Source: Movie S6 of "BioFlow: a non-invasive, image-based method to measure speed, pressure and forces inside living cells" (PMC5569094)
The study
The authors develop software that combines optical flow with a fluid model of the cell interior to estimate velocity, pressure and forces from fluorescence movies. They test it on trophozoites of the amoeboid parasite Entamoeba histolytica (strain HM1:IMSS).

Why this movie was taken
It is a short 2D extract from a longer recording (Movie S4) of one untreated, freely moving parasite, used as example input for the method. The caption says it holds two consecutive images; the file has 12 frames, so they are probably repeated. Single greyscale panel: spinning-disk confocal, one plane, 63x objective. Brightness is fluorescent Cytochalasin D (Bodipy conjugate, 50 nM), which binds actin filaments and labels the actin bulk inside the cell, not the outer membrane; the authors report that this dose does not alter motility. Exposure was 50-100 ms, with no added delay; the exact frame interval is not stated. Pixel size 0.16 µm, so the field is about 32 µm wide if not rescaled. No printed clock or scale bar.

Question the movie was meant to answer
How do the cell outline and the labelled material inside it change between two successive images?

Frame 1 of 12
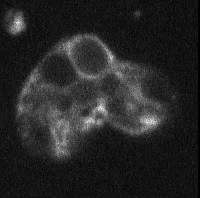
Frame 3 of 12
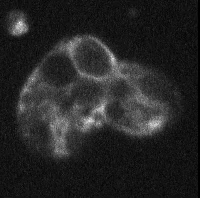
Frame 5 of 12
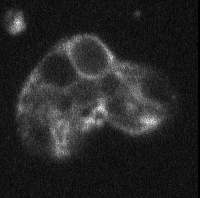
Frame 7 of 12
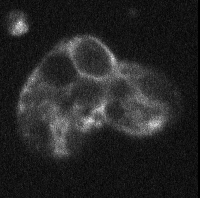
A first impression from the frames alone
Neck contents outrun the front they feed. A probe-poor compartment in the neck is displaced about 1.8 µm toward the lobe, about twice the tip actin (0.9 µm), while the far cortex hardly moves. Flow of incompressible cytoplasm from a narrow passage into a wider lobe would produce this, so the neck may be where drag and pressure drop concentrate. The ratio of neck to front displacement could serve as a simple image-based test of flow-driven protrusion. The fluid interpretation is inference.

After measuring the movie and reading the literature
Neck vacuole briefly outruns the amoeba's front
In one step of about 0.1 seconds a dark vacuole in the neck of one crawling amoeba moves about twice as far as the bright actin at its front, but over the surrounding four steps the two travel equally far, so this is a burst and not a fixed neck-to-front ratio.

The neck compartment does move farther than the front, in one frame pair of one cell. Over the four surrounding steps it does not. The proposed ratio test therefore fails in its simple form, and mass conservation could not be tested because this cell has no 3D data.

The movie alternates two pictures, frames 32 and 33 of Movie S4, about 0.1 s apart. A probe-poor compartment in the neck moves 11.9 pixels toward the lobe against about 5.5 for the tip actin. Notch and far cortex hardly move, which excludes drift. Three scale estimates give about 0.13 µm per pixel, not 0.16: about 1.5 and 0.7 µm.

The longer recording shows one jump, 1.2, 6.0, 1.2 and 1.3 pixels, while the tip advances 2.2-3.2 per step; the totals are about equal. The compartment then fades, so motion through focus may contribute, and its match across the pair is moderate. A second neck vacuole moves across the neck and parks.

Three of three other vacuoles, chosen by eye as they entered lobes of this same cell, did beat the front, by 1.75-3.2 times over all settings, though not in every step at every threshold. A vacuole already at the tip also scored 1.3-1.9, so the excess is not unique to necks and partly reflects how the edge is defined. In one transit the tip actin had nearly stopped. Quieter windows also contain occasional tracker jumps. No other cell was tested: S8, S9 and S10 were only viewed.

What is seen is displacement. Streaming with a fast core and slow walls, punctuated by vacuoles slipping past one another, is my inference. Nothing locates drag or a pressure drop at the neck.

The source paper already reports streaming and a parabolic profile in another protrusion of this cell. For this pair it places the fastest motion at the front. Its full-resolution velocity field for the same pair, Fig. S2b, shows the lobe fastest and the neck intermediate. The tracked jump, about 15 µm/s, does not fit that map locally. The tip, about 7 µm/s, also exceeds its 4.6 µm/s scale, so smoothing or overall scale could explain part of the gap; their software was not rerun. The paper's 20-cell maximum is 9.2 ± 3.8 µm/s, so the jump is high but not extreme. In Amoeba proteus, interior mitochondria also moved fast while those near the membrane stayed almost still.

What remains is small: one tracked step that disagrees with a smooth published map.

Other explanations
Rivals can coexist, so the figures do not sum to one.

1. Motion through focus or shape change adds to D1's jump (about 45%). For: D1 fades by frames 34-36; the paper's r map has material leaving and entering this plane; D1's area falls about 12%. Against: minimum grey value unchanged across the pair. Untested: no 3D data.

2. Local squeezing or rebound of one vacuole, not bulk flow (about 30%). For: a one-frame jump, D2 moving sideways. Against: many block-matching arrows in the neck and lobe point the same way, but that map contains spurious vectors.

3. D1 confused with a neighbour (about 10%). For: D1's match across 32-33 is only 0.70-0.80 in S4 and depends on window size. Against: D2 and the large body vacuole are each followed separately through frame 33.

4. Drift or noise (under 2%). The notch and far cortex hardly move.

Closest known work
Nearest: PMC5569094 (source, opened). Same cell and pair; streaming into protrusions, fast core and slow walls elsewhere in this cell. Differs: it puts the fastest motion of this pair at the front and does not track vacuoles.

PMC9986612 (opened; Amoeba proteus): mitochondria near the membrane almost stationary, those away from it fast but hard to quantify. Same: interior outpaces edge material. Differs: species, no neck, no ratio against the front.

Not opened, listing only: PMC5532237, PMC3989058, PMC9337749, PMC12699424, on pressure-driven blebs.

Left as new: only a tracked vacuole step that disagrees locally with the published smooth velocity map, in one frame pair.

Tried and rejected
Global-mask front advance gave values up to 24 px because the dim lobe rim crosses the threshold; not used. Radial edge advance in the main pair depended on threshold along the dim rim, mostly 0-5 px with outliers to 17.8, so tip actin is the front measure there; the other three transits use a lobe edge, a different front measure, so ratios are not strictly comparable. Dense block matching was used for direction only. Quieter-window control: median vacuole steps 0.3-1.4 px, but occasional jumps of 3.5-4.7 px, perhaps tracker switches, and the windows were not fully quiet. The three transits were picked by eye and not sampled blindly. Movie S9 was viewed but no neck transit was measured in it.

